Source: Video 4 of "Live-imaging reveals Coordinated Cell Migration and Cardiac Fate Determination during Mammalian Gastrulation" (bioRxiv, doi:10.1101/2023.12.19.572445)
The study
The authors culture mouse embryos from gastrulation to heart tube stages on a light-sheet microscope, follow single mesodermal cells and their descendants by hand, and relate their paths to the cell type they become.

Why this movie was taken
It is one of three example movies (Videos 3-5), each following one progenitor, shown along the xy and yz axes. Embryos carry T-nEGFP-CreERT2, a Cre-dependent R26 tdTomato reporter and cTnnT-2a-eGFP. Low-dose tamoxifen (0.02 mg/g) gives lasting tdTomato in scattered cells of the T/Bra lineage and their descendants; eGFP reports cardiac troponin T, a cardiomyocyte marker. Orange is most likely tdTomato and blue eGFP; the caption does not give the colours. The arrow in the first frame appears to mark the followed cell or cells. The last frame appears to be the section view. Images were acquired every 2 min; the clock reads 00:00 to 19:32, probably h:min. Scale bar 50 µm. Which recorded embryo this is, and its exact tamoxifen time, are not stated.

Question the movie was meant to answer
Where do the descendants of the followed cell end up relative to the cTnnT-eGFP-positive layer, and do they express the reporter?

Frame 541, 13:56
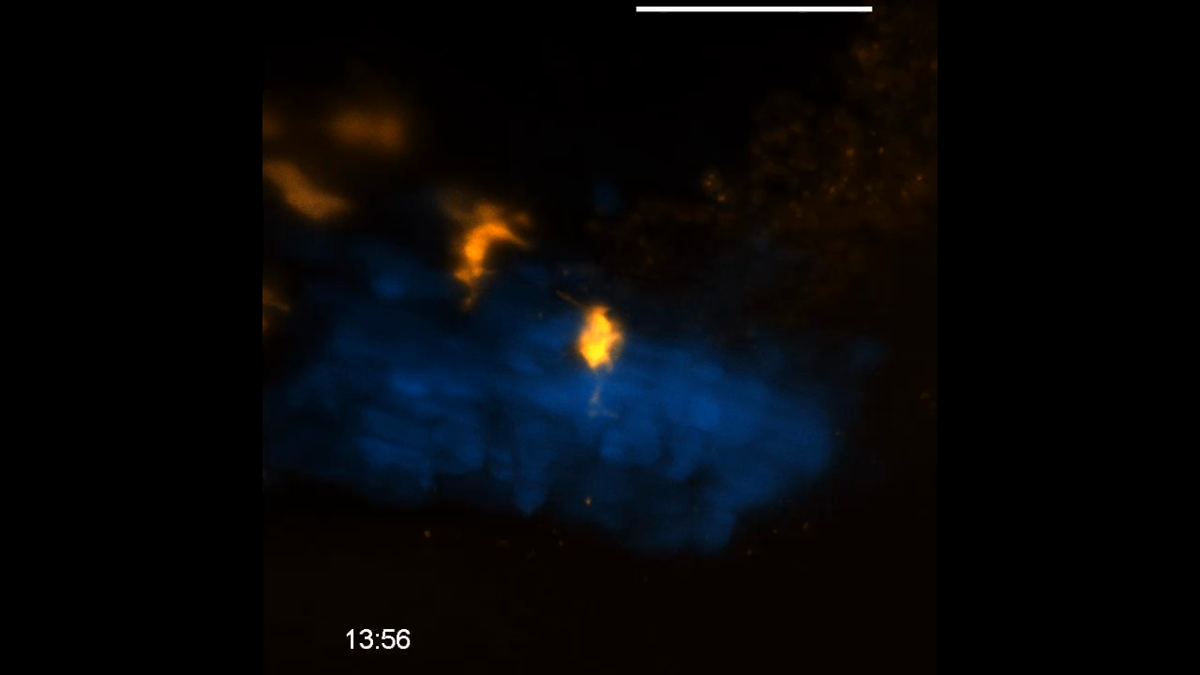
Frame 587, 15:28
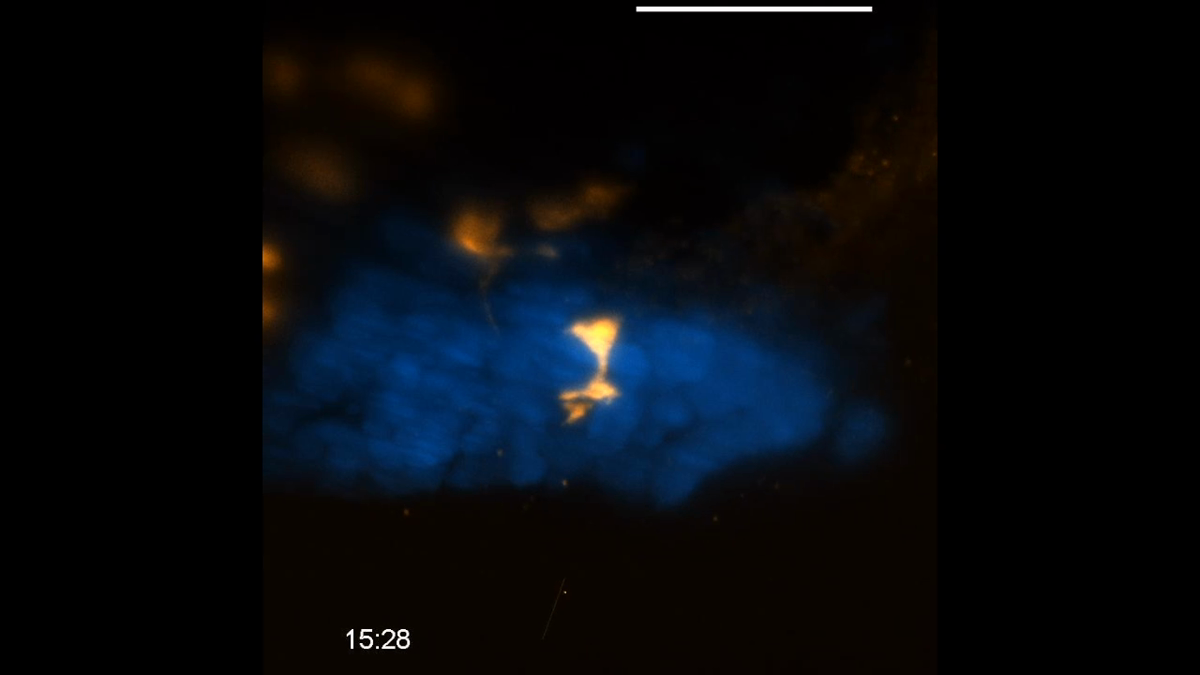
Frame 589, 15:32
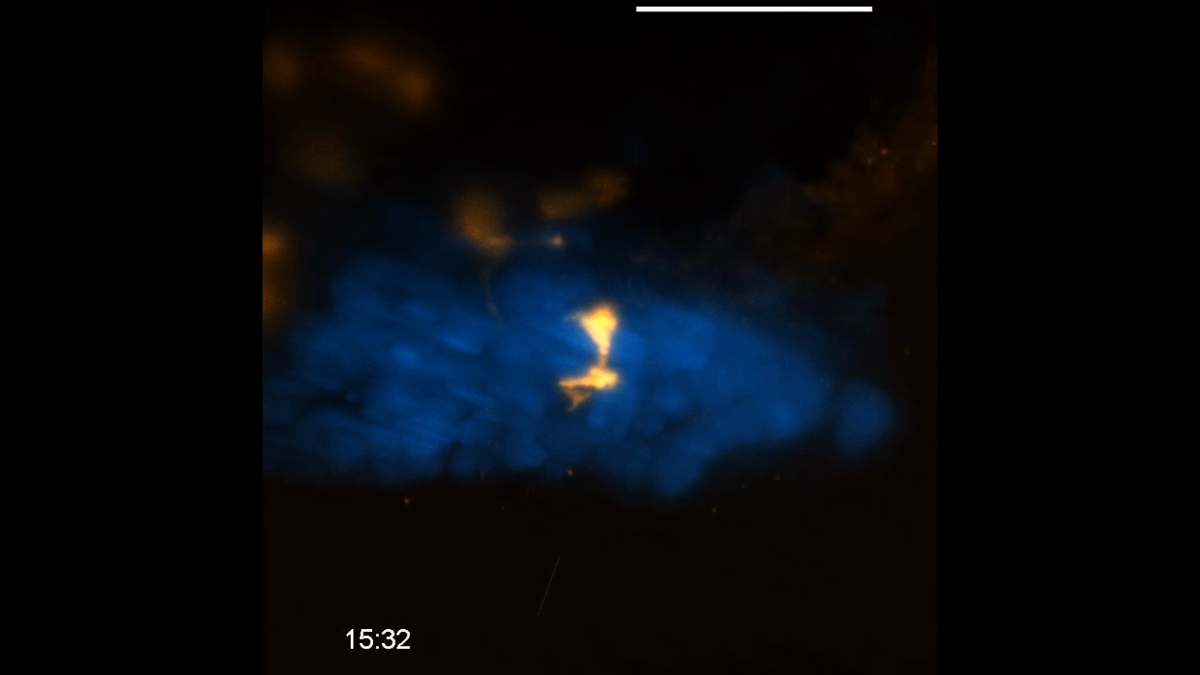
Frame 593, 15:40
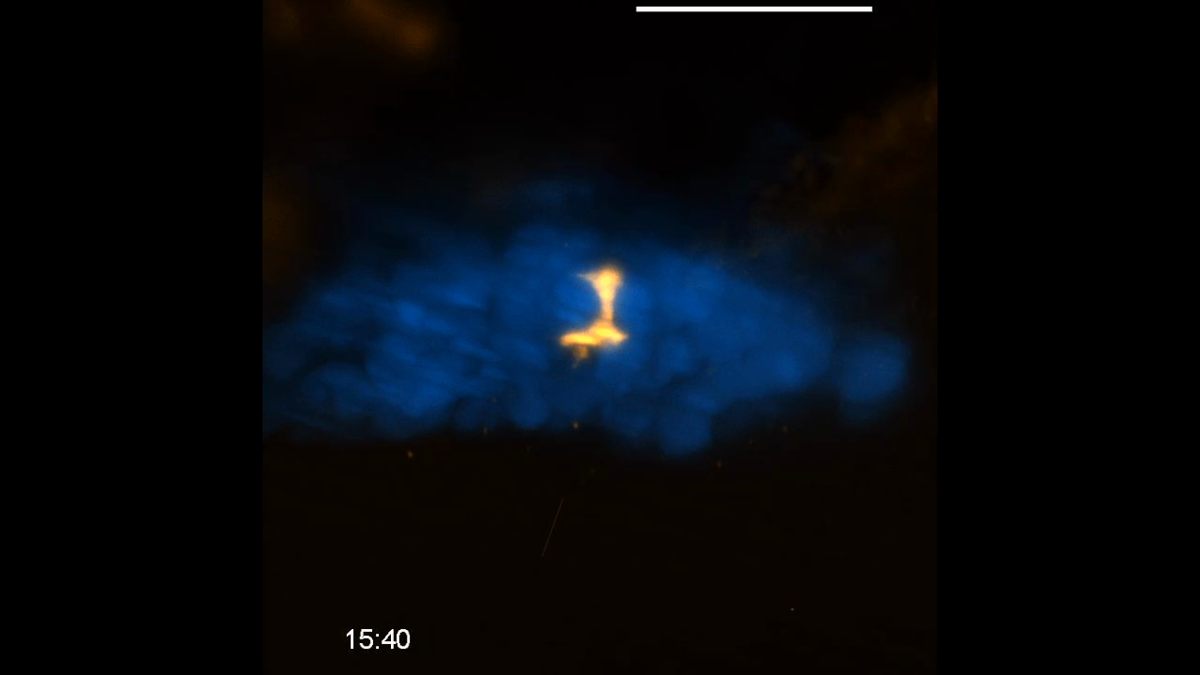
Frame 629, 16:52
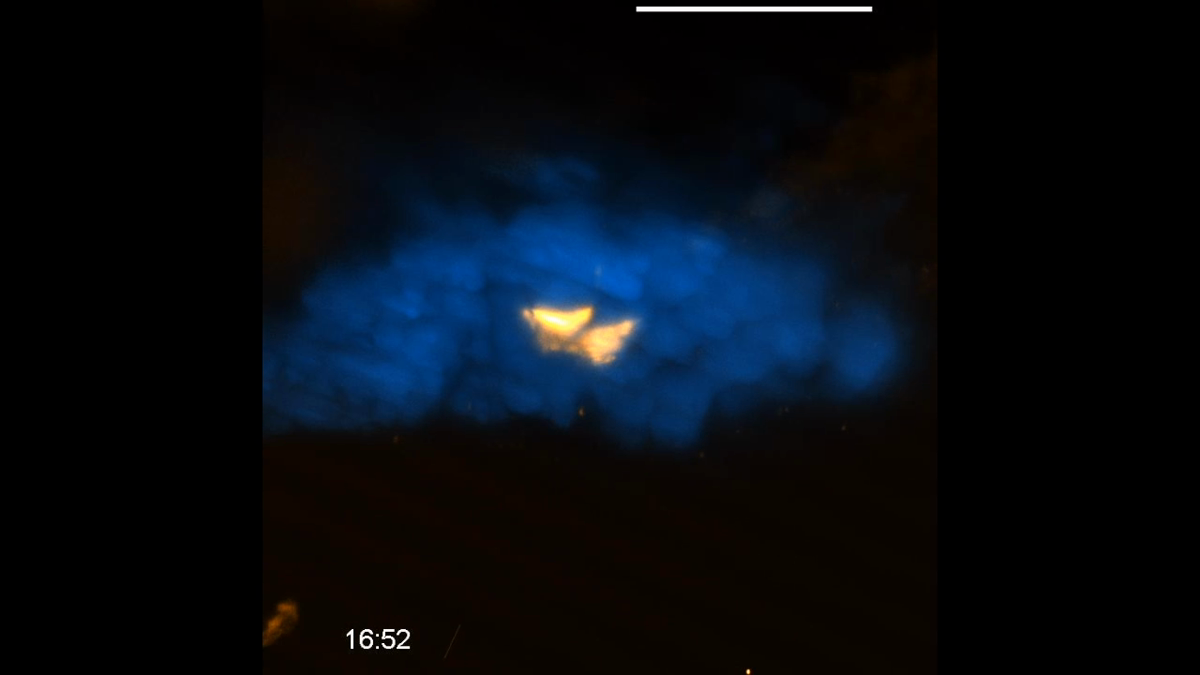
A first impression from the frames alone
Two-step body transfer: a foot forms ahead, then the cell body empties into it through a narrow neck. The frames show a leading process that swells into a branched lobe about 11-12 µm from the body, a neck that thickens, and a body that empties until one compact cell sits at the foot by 16:04. The lobe is loaded before the rear is released, unlike the smooth crawling expected of mesenchyme. Inference: this resembles saltatory nuclear translocation, as known in migrating neurons, and could let a progenitor pass between or beneath differentiating cardiomyocytes. A similar but less extreme step may recur in the upper daughter at 18:08-19:00. A sloping path through the viewed depth could imitate part of it.

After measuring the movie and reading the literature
Heart-lining precursor moves its body in two steps
In one cell, once, a precursor of the heart's inner lining, overlapping the forming muscle layer, pushed out a foot about 11-14 µm ahead, slowly filled it through a thin neck, emptied the rest of its body into it within about 12 minutes, and divided about 36 minutes later.

The cells that will line the heart must reach the inner side of the layer that becomes muscle. This movie follows one such cell; its title card says 'Endocardium progenitor'. What follows rests on one event in that one cell. The tests that would settle its cause, depth reslices and a nuclear marker, cannot be run on this file.

The first reader saw the cell build a foot and empty its body into it. That is there. I registered the frames on the blue muscle sheet, because the view was re-centred by about 9 µm just as the step ended. The foot appears at about 14:44 and stays near one place. Over 52 minutes it gains content at about 0.9 % per minute, with pauses, then over 12 minutes at about 3.6 %, until 95 % lies beyond the neck at 15:48. The result does not depend on where the line is drawn, and from 15:00 the neck, about 2.5 µm wide or less, stays within a few micrometres. A thin fibre is left behind. Against this, the body is saturated and the total signal is only roughly constant, dipping at 15:40 and rising after division, so a change of viewed depth is unlikely but not excluded.

Two further features matter. An earlier process with its own lobe reached about 17 µm and was withdrawn without the body following. And the cell divided at 16:24, so the compact shape at 16:04 is partly preparation for division. Rounding alone is a poor explanation: loading began 100 minutes earlier, and before the previous division the process went back into the body. A link to division thus holds in 1 of 2 divisions.

The interpretation is partly supported. Process first and bulk last is seen. That the fast phase is the nucleus, or that the neck is a gap between muscle cells, is inferred. The likeness to neurons is one of form. Unlikeness to mesenchyme is not shown. No second case was found in three other movies, but they are weak tests, and the upper daughter's later elongation is ordinary.

The source paper contains the event. Figure 7-S2B prints this sequence, hourglass included, and the text says endocardial cells crossed the reporter-positive myocardium, n=13; the published version agrees. In the passages read, the two speeds and the withdrawn process are not described; several figures and the supplementary PDF were not opened.

So this is a well-resolved single case of a known kind of movement, already pictured by the authors. Whether their other crossing cells do the same is open.

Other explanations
1. Tilt or change of viewed depth: about 0.15. For: one view, a re-centring at 15:32-15:40, total signal that dips at 15:40 and rises after division. Against: the foot held about half the signal before the re-centring, foot gain mirrors body loss, and a trailing fibre is left. Not excluded without the stack.
2. Mitotic rounding alone (the cell gathers at its heavier end before dividing): about 0.15 as main cause; likely contributor to the compact shape at 16:04-16:20. For: division at 16:24. Against: loading began about 100 min earlier; before the previous division (about 09:24) a long process went back INTO the body (seen by eye; not measured).
3. The foot is another cell: under 0.05. It grows along a continuous process and ends as one body that divides.
4. Self-driven saltatory nuclear movement, as the first reader suggested, versus passive hold-up at a gap: cannot be separated here.
5. Unusual for mesenchyme: not supported; process first, body later is a common mode of confined migration (established knowledge).

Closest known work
NEAREST: PMC12170898 (opened in passages; published version of the source): same cell type and crossing, n=13, same panel as EV5B. Left as new: only the measured two-speed transfer, the withdrawn earlier process and the timing to division, in one cell.
PMC11790904 (opened in passages): neurons repeat leading-process extension then cell-body translocation in confining 3D surroundings. Same two steps; differs in cell type and in having a mechanism.
PMC7467727 (opened in passages): outer radial glia make a mitotic somal translocation along a process before dividing. Same order, jump then division; differs in tissue, and here loading began about 100 min before division.
PMC8039384 (opened in passages): leukocytes squeezing through endothelial junctions, about 10 min, nucleus suggested to help hold the gap open. Similar idea; different cell and barrier.
PMC5731822 (opening of abstract seen in search only): live mouse heart-tube imaging with cell tracking; body transfer not mentioned there.

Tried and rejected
Re-centring or splice as the cause: real shift of about 43 px at 589-593, but the transfer survives registration. Line position as the cause of two phases: form unchanged over five positions and with area fraction. Strict signal conservation: not upheld over the longer run. Blue rise as proof of crossing: rejected, surroundings brighten too. First process-length measure after 13:56 was wrong (captured unrelated spots); repeated with a connected-object rule, whose lengths still jump where the process is faint. First hourglass test on Video 5 failed for lack of a scale, redone. Recurrence in the upper daughter: not accepted. Literature: seven searches; no description of this step in endocardial progenitors in the titles and openings shown.

